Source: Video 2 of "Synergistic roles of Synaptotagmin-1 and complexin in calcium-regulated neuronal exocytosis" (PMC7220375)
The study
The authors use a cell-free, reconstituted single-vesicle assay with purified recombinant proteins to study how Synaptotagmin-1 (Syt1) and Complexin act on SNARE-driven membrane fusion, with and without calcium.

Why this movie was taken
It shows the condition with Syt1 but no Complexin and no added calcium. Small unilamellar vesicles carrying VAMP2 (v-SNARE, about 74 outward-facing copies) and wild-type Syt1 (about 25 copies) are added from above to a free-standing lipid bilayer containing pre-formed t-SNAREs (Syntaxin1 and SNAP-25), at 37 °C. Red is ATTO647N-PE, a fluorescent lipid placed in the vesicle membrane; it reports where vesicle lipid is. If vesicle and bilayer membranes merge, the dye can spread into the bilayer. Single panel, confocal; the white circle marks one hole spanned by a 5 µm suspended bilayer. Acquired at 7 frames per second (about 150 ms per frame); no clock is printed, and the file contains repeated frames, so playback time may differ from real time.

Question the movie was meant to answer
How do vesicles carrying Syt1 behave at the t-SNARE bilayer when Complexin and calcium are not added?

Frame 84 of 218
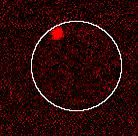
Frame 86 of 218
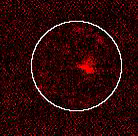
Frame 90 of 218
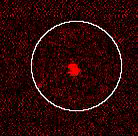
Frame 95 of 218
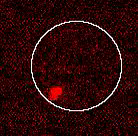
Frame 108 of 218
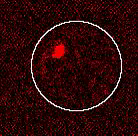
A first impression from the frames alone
A Syt1-bearing vesicle is held at the membrane but diffuses sideways about as fast as lipid. The spot crosses the hole repeatedly in steps of about 0.4–2.5 µm per exposure and keeps returning in focus. Its mobility is close to that of lipid in bilayers of this kind. With about 74 VAMP2 and 25 Syt1 copies, one might expect many trans contacts and slow, multivalent motion. Lipid-like mobility suggests that few contacts are engaged, or that drag is set by a small membrane footprint. A few tethers could then delay fusion for seconds without forming a clamp. The companion vesicle with Complexin stopped moving, so immobilisation and clamping may be one transition. Tether number is inferred and not seen.

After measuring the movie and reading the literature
Syt1 vesicle skates about as fast as lipid
One vesicle carrying the calcium sensor Syt1 wandered over the target membrane for about 3 seconds at roughly the speed of a lipid before its dye spread into the membrane, which fits loose attachment but cannot count the contacts.

A synaptic vesicle must touch the plasma membrane, be held, and then fuse. Video 2 shows one vesicle with VAMP2 and Syt1 on a suspended t-SNARE bilayer without Complexin or calcium. The first reader saw it move about as fast as lipid and inferred few contacts.

What cannot be tested comes first: the number of contacts. There is one vesicle, one movie of this condition, and no mobility data for Syt1 mutants.

The motion is real. The vesicle is visible in 21 of 21 consecutive exposures, about 3 s. Steps have a median of 1.03 µm; shuffling the order doubles the mean squared step (p = 0.0001), so these are not unrelated landings. Three ways of locating the spot agree. Diffusion in a reflecting disc gives 3.2 µm²/s (1.6-5.2), or 2.7 without the largest jump and what precedes it. Arrested vesicles in Videos 3 and 5 move hundreds of times less. The same laboratory measured lipid at 2.2 ± 0.8 µm²/s, so the lipid comparison holds for this vesicle.

The meaning is less secure. In this assay, free motion has already been read as absence of multivalent Syt1 attachment. For DNA-tethered liposomes, one tether gives about 1.4 µm²/s; by that rule this vesicle has about one attachment. But contacts crowded within 10 nm could move together at 1.8-4.8 µm²/s, so a small SNARE cluster fits as well. Another laboratory's SNARE-docked vesicles moved at only 0.42 µm²/s.

The source paper reports that about 80% of such vesicles stay mobile and fuse after 5-6 s, and that Complexin makes all immobile. Syt1 mutants that cannot clamp still delay fusion by 2-3 s, in line with a delay that needs no stable clamp. I found no diffusion coefficient. The caption calls the motion 'slow'; this vesicle is not slow against lipid.

Is arrest the same event as clamping? In Video 3, with Complexin, a spot is about 1 µm away at one exposure, with the final site empty, and a spot is fixed at that site afterwards. A short skate then arrest is likely, but exposure 10 shows two spots, so two vesicles remain possible. It is one event.

A caution: Video 4 (with Complexin) reproduces a stretch of Video 1 (without), 24 of 24 exposures in order. They are one recording under two labels, so they cannot be two controls. The cause is unknown.

Decisive test: track many vesicles above 50 Hz with VAMP2 only, non-zippering VAMP2 plus Syt1, and Syt1 PIP2-binding, Q and F349A mutants, measuring lipid diffusion in the same holes and timing arrest after adding Complexin.

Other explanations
1. Compact multi-SNARE patch instead of few tethers: fits D; about 45%, not separable here.
2. Several vesicles landing in turn: against, position memory p = 0.0001 and 21 of 21 exposures occupied, never two comparable spots. The 2.53 µm jump could be one swap (chance of so large a step 0.09-0.42 for D = 2.5-4); dropping it gives D 2.7. About 8%.
3. Undocked vesicle drifting above the membrane: Stokes D 8-13 µm²/s for 25-40 nm radius, above the interval; stays in focus 3 s. About 3%.
4. Drift or localisation noise: fixed spots in Videos 3 and 5 have MSD1 0.002-0.015 µm²; successive steps show no persistence. Under 2%.
5. Rim sticking: visits r/R up to 0.86 but returns inward. Unlikely.
6. Syt1 slows the vesicle ('slow diffusion', caption): not supported. Video 1 segment D about 1.5 (0.6-2.6), probability 0.96 that it is below Video 2; but n = 1 each, rim-hugging, cropped, and its label is in doubt.

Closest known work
Nearest: PMC6349546 (opened), same assay, low VAMP2. Same: mobility read as loss of multivalent Syt1 attachment; lipid D 2.2 µm²/s. Differs: wild-type Syt1 vesicles frozen there; no vesicle D in the passages read. Left as new: an estimate of D, from one vesicle, for wild-type Syt1 at physiological VAMP2.
PMC8071798 (opened), reviewing Kuhlmann 2017: docked VAMP2 vesicles on free-standing membrane D = 0.42 ± 0.15 µm²/s, attributed to close contact and multiple SNARE complexes; chromaffin granules 0.34. Same idea, opposite outcome, about 7 times slower; vesicles, lipids and acceptor differ.
PMC8517973 (opened): DNA-tethered liposomes; mobility reports tether number and size. Principle known; no SNARE or Syt1.
PMC9020821 (opened): again mobile Syt1-vSUVs (about 80%, 5-6 s); a DNA-imposed delay lets Complexin clamp and immobilise.
PMC4499801 (abstract only): fluid pore-spanning membranes.

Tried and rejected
My first reading of Video 3, that its vesicle is fixed from its appearance, was wrong and is withdrawn: the home site is empty at exposure 11.
First MSD analysis (part of a check, all of): amplitude read as a coordinate; redone in a check.
Lipid D from this movie's fusion patch: one usable exposure (sigma 0.50 ± 0.04 µm), start time unknown, weak lower limit only.
Videos 1 and 4 as two independent controls: rejected. Video 4 (labelled vSUV + Complexin) matches Video 1 (labelled vSUV): 24 of 24 exposures match best, in order, exposures 38-41 and 45-64 of Video 1 (three skipped), including 8 of 8 spot-free ones. With bright spots clipped, matched correlations are 0.35-0.53 against an unmatched maximum of 0.28; Video 2 and 3 controls reach at most 0.39 and 0.37, overlapping the weakest matches singly but not the ordered run. Spot positions agree to 0.03-0.06 µm after a fixed 0.16 µm offset. One recording under two labels; cause unknown; one search found no correction. This does not touch Video 2 or the ensemble survival data.

